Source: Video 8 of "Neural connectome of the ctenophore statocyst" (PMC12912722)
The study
The authors map the cells and synapses of the aboral organ, the gravity sensor of the comb jelly Mnemiopsis leidyi, by volume electron microscopy, and film its balancer cilia at high speed. In this organ a statolith made of lithocytes rests on four groups of balancer cilia, inside a cavity enclosed by dome cilia.

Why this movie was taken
The quantified recordings used larvae within 20° of upright; this one shows two examples outside that range. Live, unlabelled 5-day-old cydippid larvae, gently held under a coverslip, were filmed by DIC (40x, 850 nm strobe light) on a microscope turned so its stage is vertical. Left (teal frame): sagittal plane, tilted about 135°. Right (orange frame): tentacular plane, about 60°. White arrowheads appear to mark the balancer cilia analysed. Beside each image is a kymograph, with time running downward (arrow 2 s). The caption mentions kymographs from two clusters and a moving white line; how these map onto the strips is unclear. Recorded at 100 frames per second, played at 30 (0.3x). Scale bar 50 µm.

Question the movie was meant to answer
How do the balancer cilia on the two sides beat when the organ is tilted relative to gravity?

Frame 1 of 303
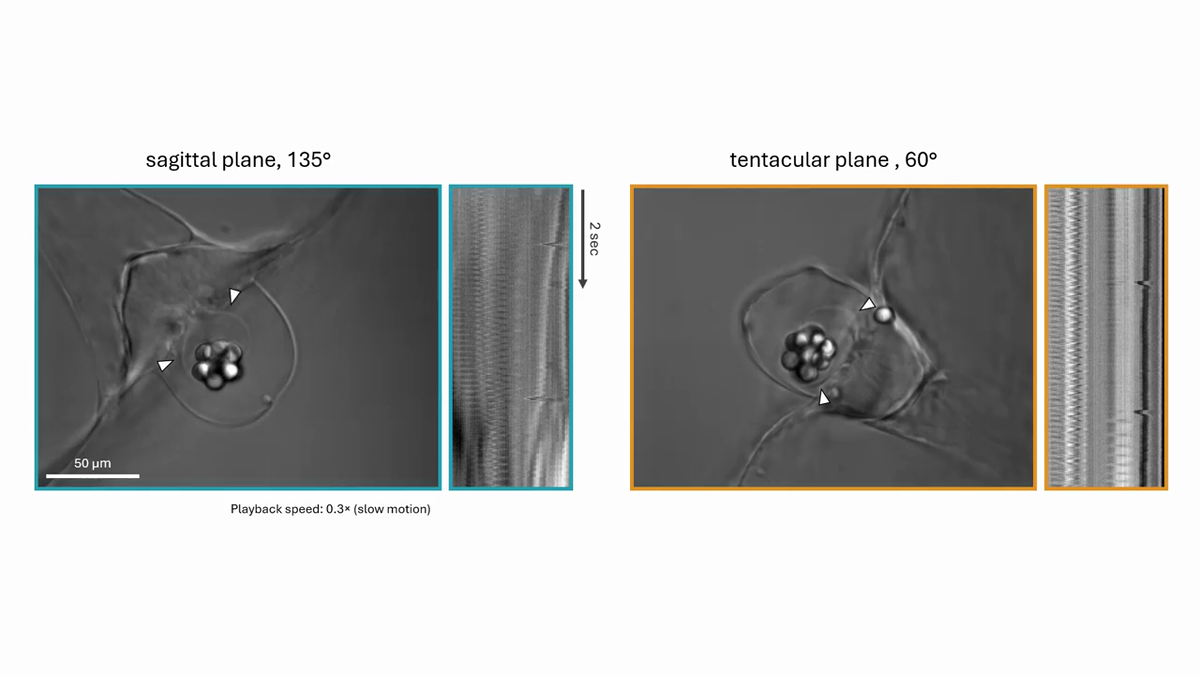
The aboral organ is the comb jelly's gravity sensor: a statolith of clustered lithocytes rests on four groups of balancer cilia, which rise from the organ's epithelial floor inside a dome built of cilia. In ctenophores generally, tilt makes the statolith's weight load the balancers unequally and changes their beating; this signal spreads along ciliated grooves to pace the comb rows and steer the animal. Here the question is whether the two sides beat alike when tilt is large.

Both organs are already tilted, so there is no upright baseline. At 135° the dome faces obliquely downward, so the statolith probably hangs partly from its balancers; at 60° it probably leans toward the lower side. In both animals the lithocytes remain one compact cluster within the cavity, off the floor, so their attachment has apparently held.

A still cannot show beating, but the kymographs record it. In each, one part carries a fine, regular zigzag, a rhythmic beat of several cycles per second, while the other has nearly straight traces broken by two brief deflections seconds apart. This suggests one balancer group beats steadily while the other is mostly quiet, with isolated single beats. Which strip belongs to the upper or lower group is not yet clear.

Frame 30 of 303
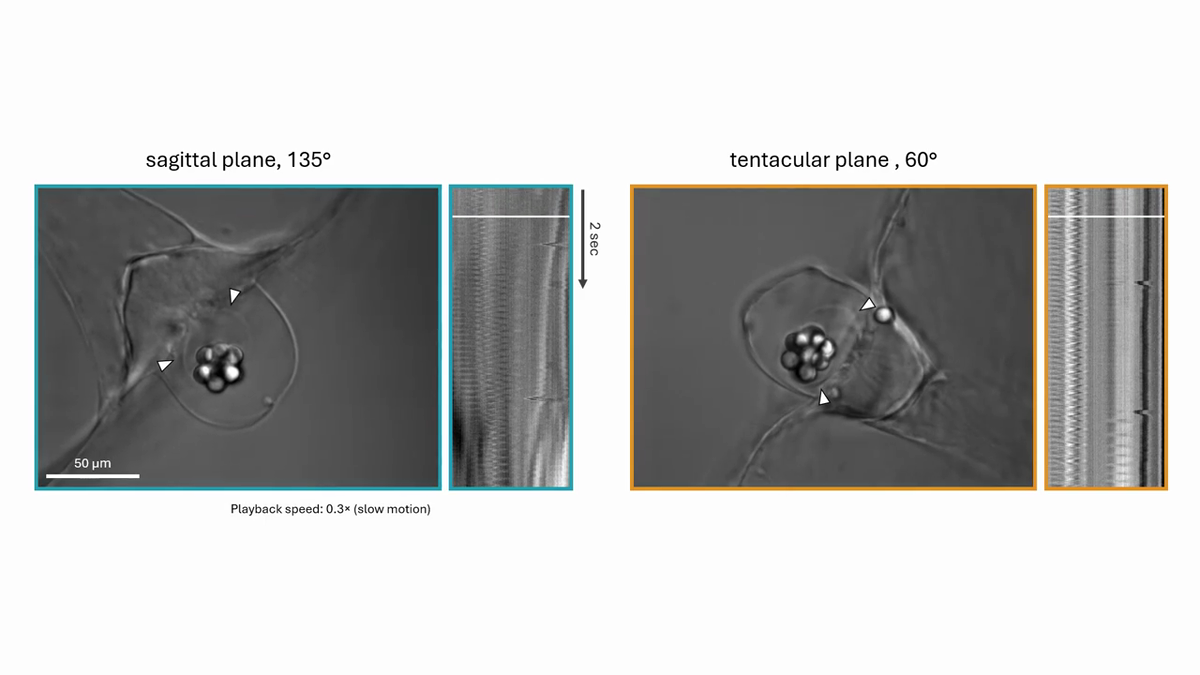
Under a tilt that does not change, both organs hold a steady, uneven state: the upper balancer group beats rhythmically while the lower group stays almost still. In the images, cilia beside the upper arrowhead sweep back and forth in both larvae, and those beside the lower arrowhead keep one curved pose against the statolith. This matches the kymographs if they run from the upper group (zigzag) to the lower one (straighter traces). The white line moving down both strips is a time cursor.

The upper cilia of the 135° larva make about nine cycles per second. At 60° two rhythms overlap there, about 9.5 per second along the arched cilia and about 7 per second nearer their base, probably two groups seen in projection. Sharing one statolith evidently does not force all balancers into one rhythm.

The 135° animal drifts as a whole by about 1.5 µm, but the lithocyte cluster keeps its place within each cavity, so the mean load on each group is probably almost constant. A bending load would probably set each group's rate through its own mechanosensitive channels and membrane potential, while the aboral nerve net, which synapses on balancer cells (PMC13482580), could set it too.

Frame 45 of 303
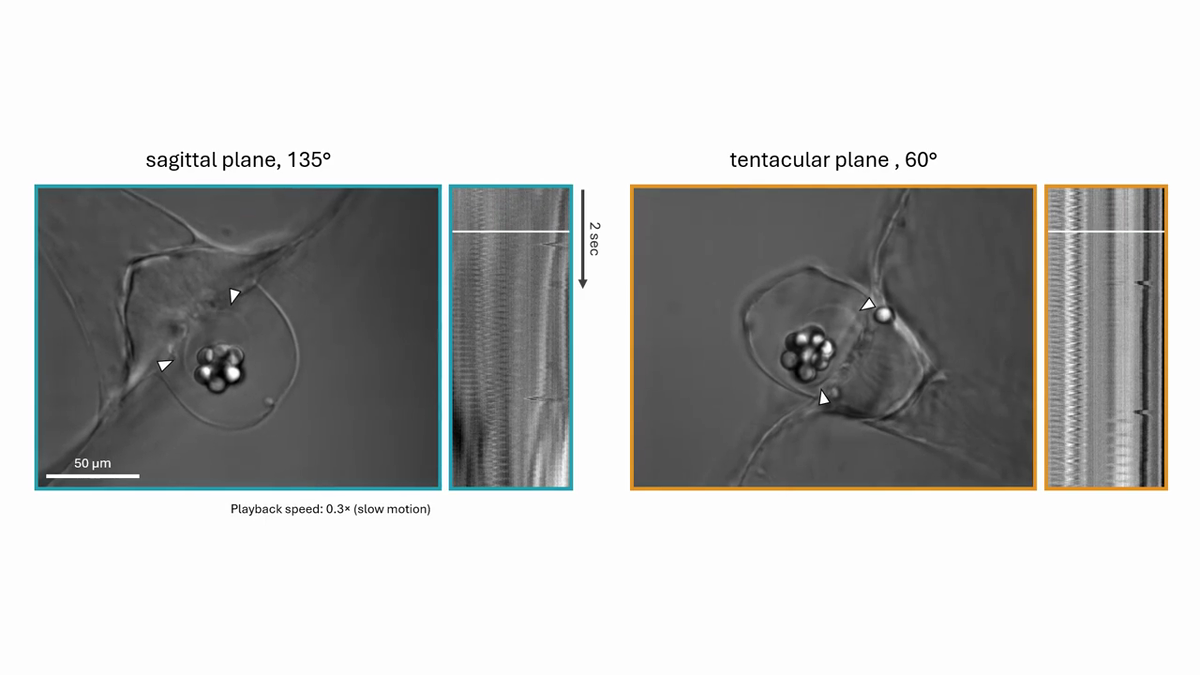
Neither organ changed its activity over this roughly 0.3 s. The upper balancers continue their regular beat in both larvae, while the lower group keeps its curved, still pose. The 135° animal drifts by less than a micrometre, carrying statolith, dome and body together, so the uneven activity persists with no shift of the statolith within its organ.

The cursor is now close to the first isolated deflection in the 135° larva. In the kymographs, the two deflections lie about 3 s apart in that animal and about 2.5 s apart in the 60° animal. If they are single strokes, the lower cilia can still beat, so their stillness is probably an actively held or below-threshold state rather than mechanical jamming under the statolith. An occasional depolarisation, arising in the balancer cells or delivered by the nerve net, could release each stroke. The movie cannot separate these sources.

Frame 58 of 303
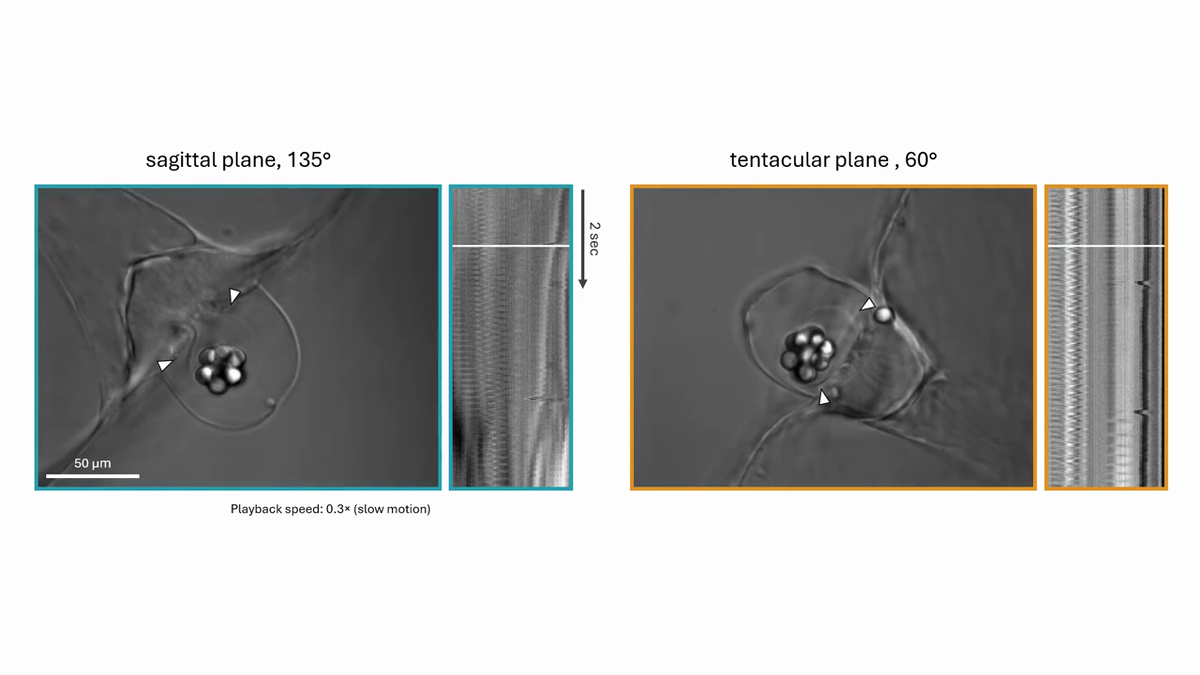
In the 135° larva, the lower balancer group makes one isolated stroke. After more than a second in the same pose, the cilium-like bundle beside the lower arrowhead bends sharply near its base within the last two frames, as the kymograph's straighter trace shows its first brief deflection. The upper cilia pass through several cycles in this roughly 0.3 s and keep their rhythm. Whatever triggered the stroke therefore acted on the lower group without resetting the upper one, which argues against a signal that drives both groups equally.

The lithocyte cluster moves with the dome and body as the animal drifts and shows no displacement of its own, so the bending has not visibly tugged the statolith. The stroke thus shows that the still cilia keep a working motor and a way to be excited.

The 60° larva has made no such stroke: its lower group stays still while the upper cilia beat.

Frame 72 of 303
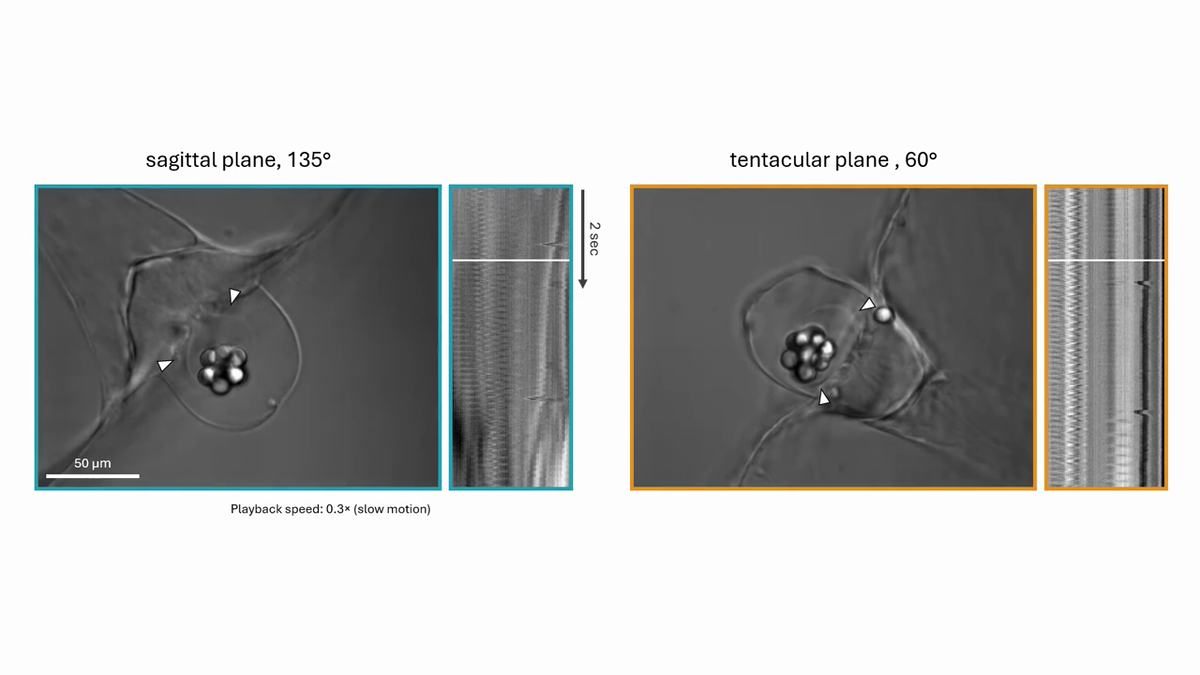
In the 135° larva, the lower group's stroke ends and its cilia return to their resting curve within about 0.1 s, so it was a single event and did not start a beating bout. The base of the bundle is sharply bent at first, straightens over the next few frames and then stays still, while the upper cilia beat on. One excitation probably gave one cycle before the cilia returned to a below-threshold state.

The lithocyte cluster keeps its distance from the floor to within a few tenths of a micrometre. The animal drifts by about 0.7 µm, but cluster, dome and body move together, so the stroke leaves no lasting change in where the statolith sits.

The 60° larva keeps its uneven state, with the upper cilia beating and the lower ones still.

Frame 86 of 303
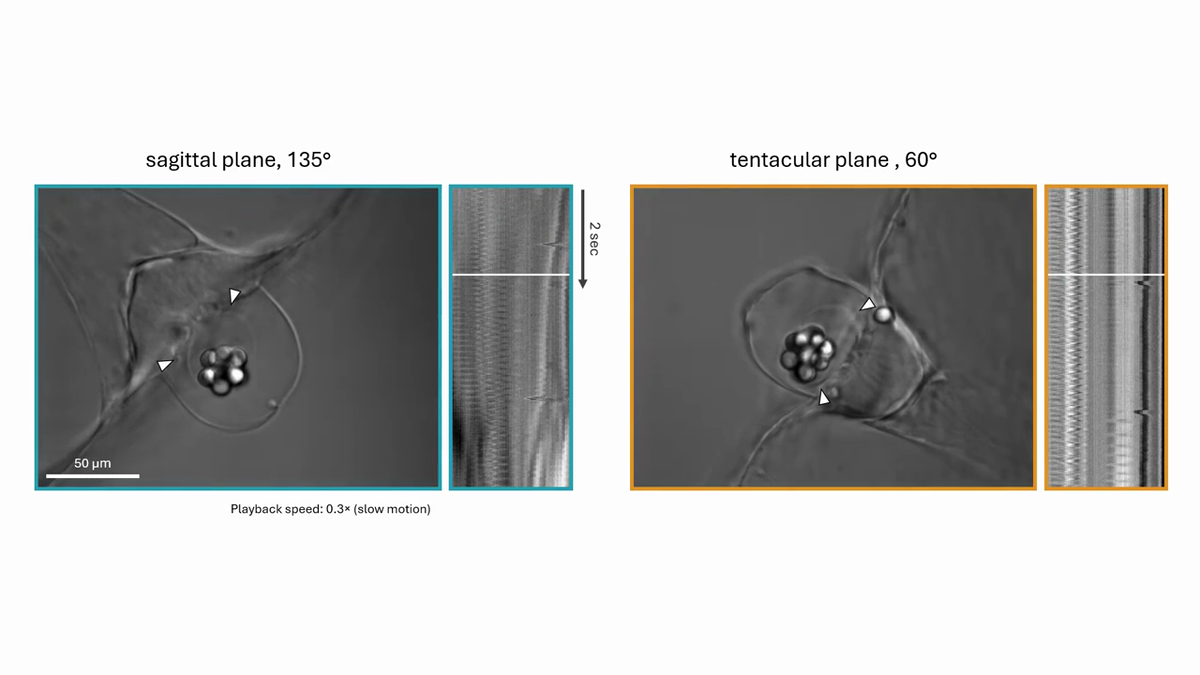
In the 135° larva, the lower balancer group stays still after its single stroke, while the upper group keeps its rhythm. About 0.6 s have passed, in which the upper cilia have run through five or so cycles and the lower ones have made none. The active group's beat therefore does not pull the quiet one along, despite the shared statolith. The quiet cilia probably fire only when an occasional input crosses threshold, and that input evidently left no lasting excitation.

The lithocyte cluster holds its position within both organs. The slow movement of the 135° cluster is shared by dome and body, so it is drift of the animal and not a tug by the balancers.

In the 60° larva, regular beating above and stillness below also continue side by side. The cursor is less than 0.2 s short of its first isolated deflection, with no statolith movement leading up to it beyond its usual slight rocking.

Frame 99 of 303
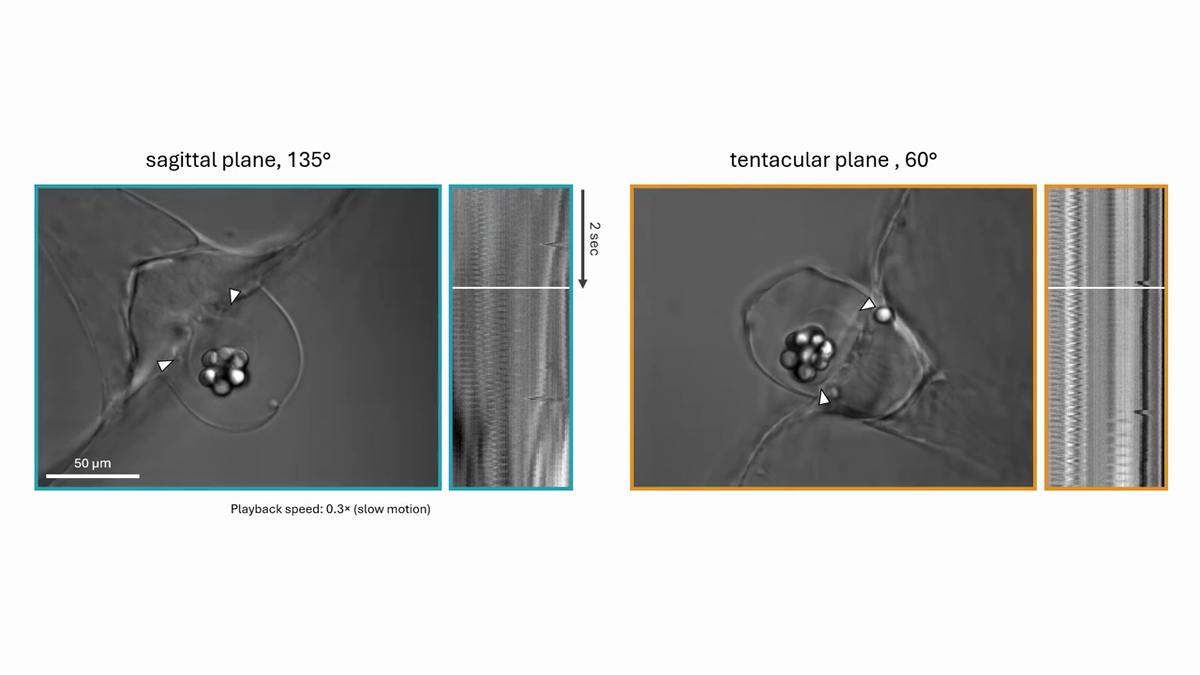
In the 60° larva, the lower balancer group makes its first isolated stroke. Cilia beside the lower arrowhead swing away from their resting line under the statolith and return in about 0.1 s, at the deflection in the straighter, dark trace. The upper cilia keep both their rhythms through it. As in the 135° animal, one excitation gives one cycle and no beating bout so far, so lower cilia that are held still but can fire may be a shared feature of strongly tilted organs. Two animals cannot establish that.

The lithocyte cluster rocks during the stroke by no more than the 0.2 to 0.3 µm it shows in ordinary cycles. Whatever released the stroke therefore probably did not need a large load change, which fits spontaneous or synaptic excitation.

In the 135° larva, the upper cilia beat on and the lower ones stay silent, while the whole animal drifts slowly.

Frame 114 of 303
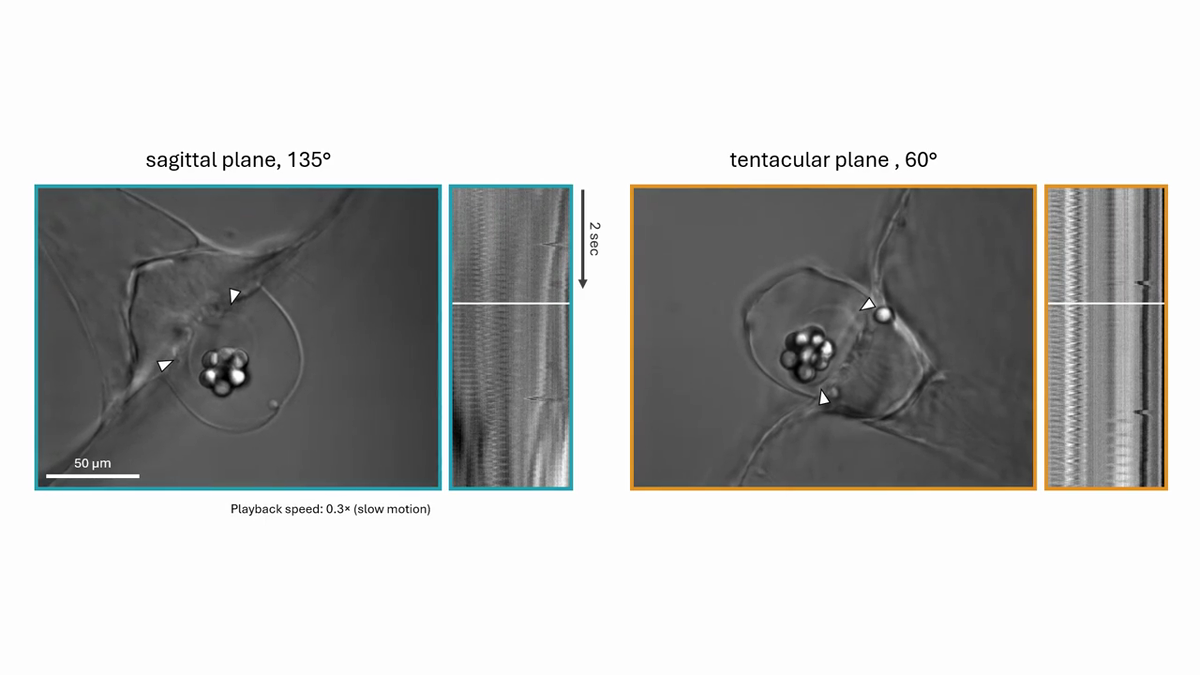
In the 60° larva, the lower balancer group stays still after its single stroke. About 0.3 s have passed, and the lower cilia keep their resting curve while the upper ones continue at about 9.5 and 7 cycles per second. As in the 135° animal, the excitation was probably brief and left no sustained drive, since a group switched into beating at the upper cilia's rate would have shown further strokes by now.

In the 135° larva, steady beating above and stillness below also persist, about 1.2 s after its own stroke. Neither lithocyte cluster shifts within its organ, so the difference between the two groups continues under an apparently constant load. That is compatible with each group holding its own level of excitability, set by load, neural input or both. In both planes it is the lower side that is held still, which would fit a rule tied to gravity, though the movie cannot show that tilt caused it.

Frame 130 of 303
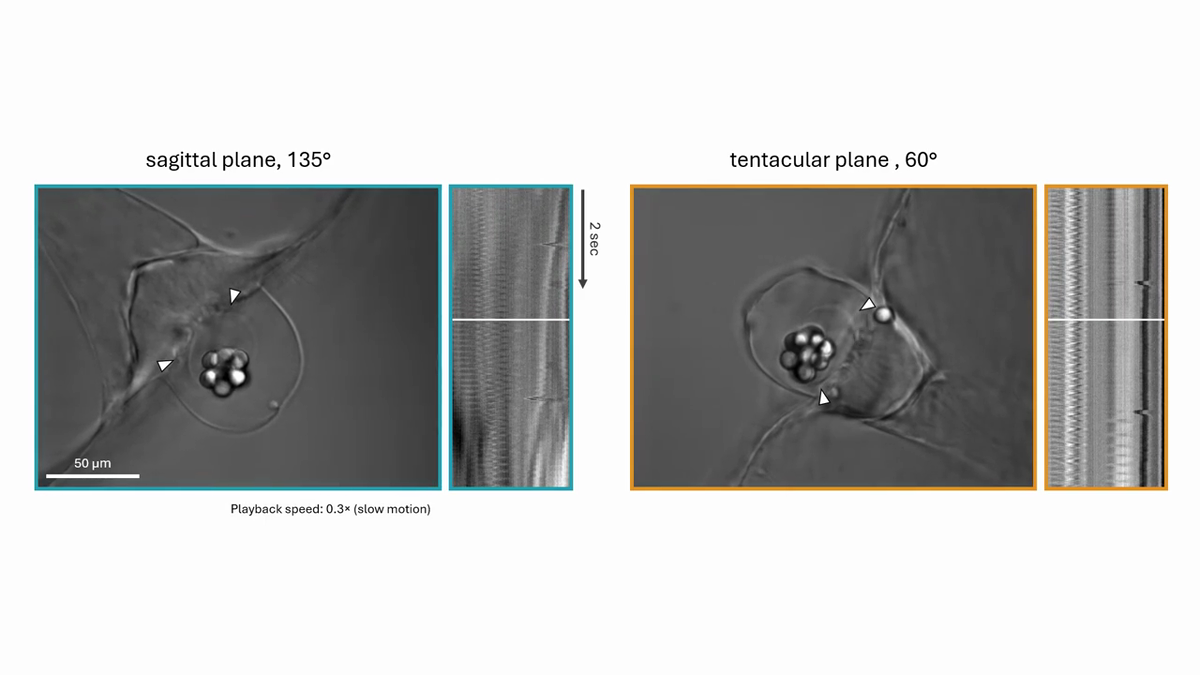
Neither organ changed visibly over this roughly 0.3 s. In both larvae the upper balancers keep their regular beat while the lower ones stay still, and the straighter traces show no deflection. The lithocyte clusters keep their place within their domes, so there is no sign that the load on the balancers changed.

The lower groups have now been still for about 1.5 s since the stroke in the 135° larva and about 0.7 s in the 60° larva, long enough for the upper groups to complete several cycles. Each isolated stroke therefore looks like a separate, rare event and not part of a slowed regular beat, although two deflections per kymograph are too few to test for a slow rhythm. Probably the active cells run a self-sustaining cycle while the quiet ones rest below threshold.

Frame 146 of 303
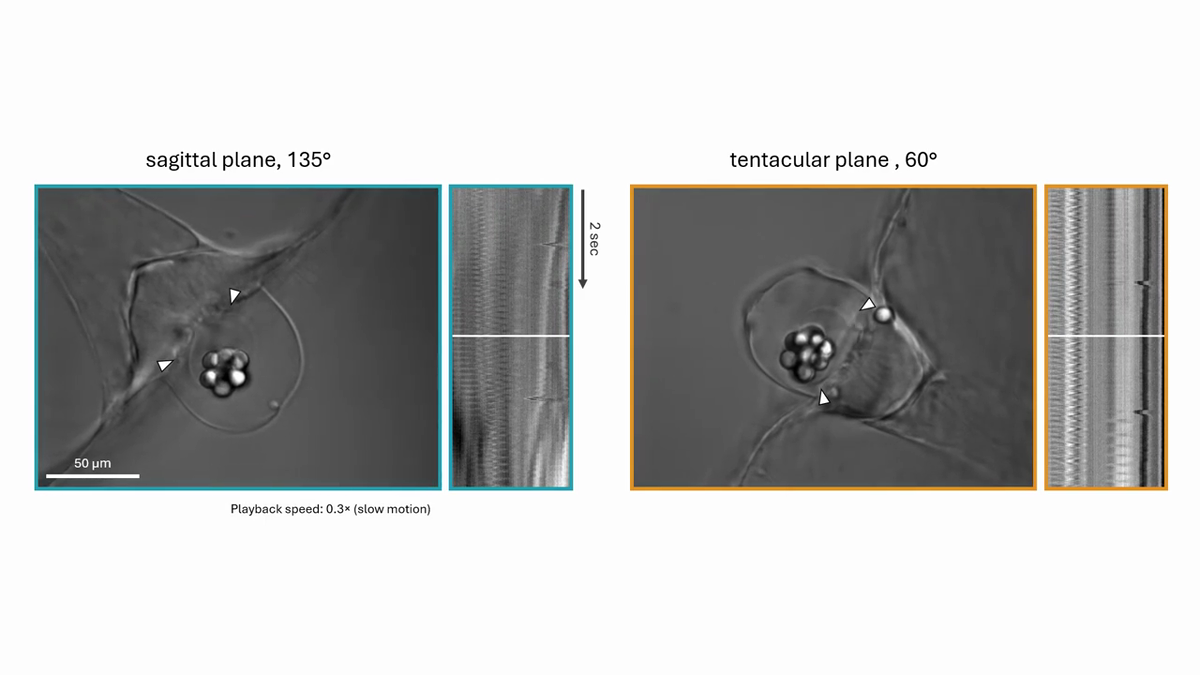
Neither organ visibly changed its activity over this roughly 0.3 s. In both larvae the upper balancers keep a regular beat, evenly spaced through the stretch just crossed, while the lower ones make no stroke. The lower cilia have now been still for about 1.8 s since the stroke in the 135° larva and about 1 s in the 60° larva.

The lithocyte clusters stay in place within their domes, so nothing suggests that the statolith is redistributing its load. Known mechanosensory cells often adapt to a sustained stimulus within seconds. Here the contrast between upper and lower groups shows no sign of fading, so any adaptation is probably slow, incomplete or already over, since the recording begins after the tilt. Persistent neural input to one group could equally maintain it.

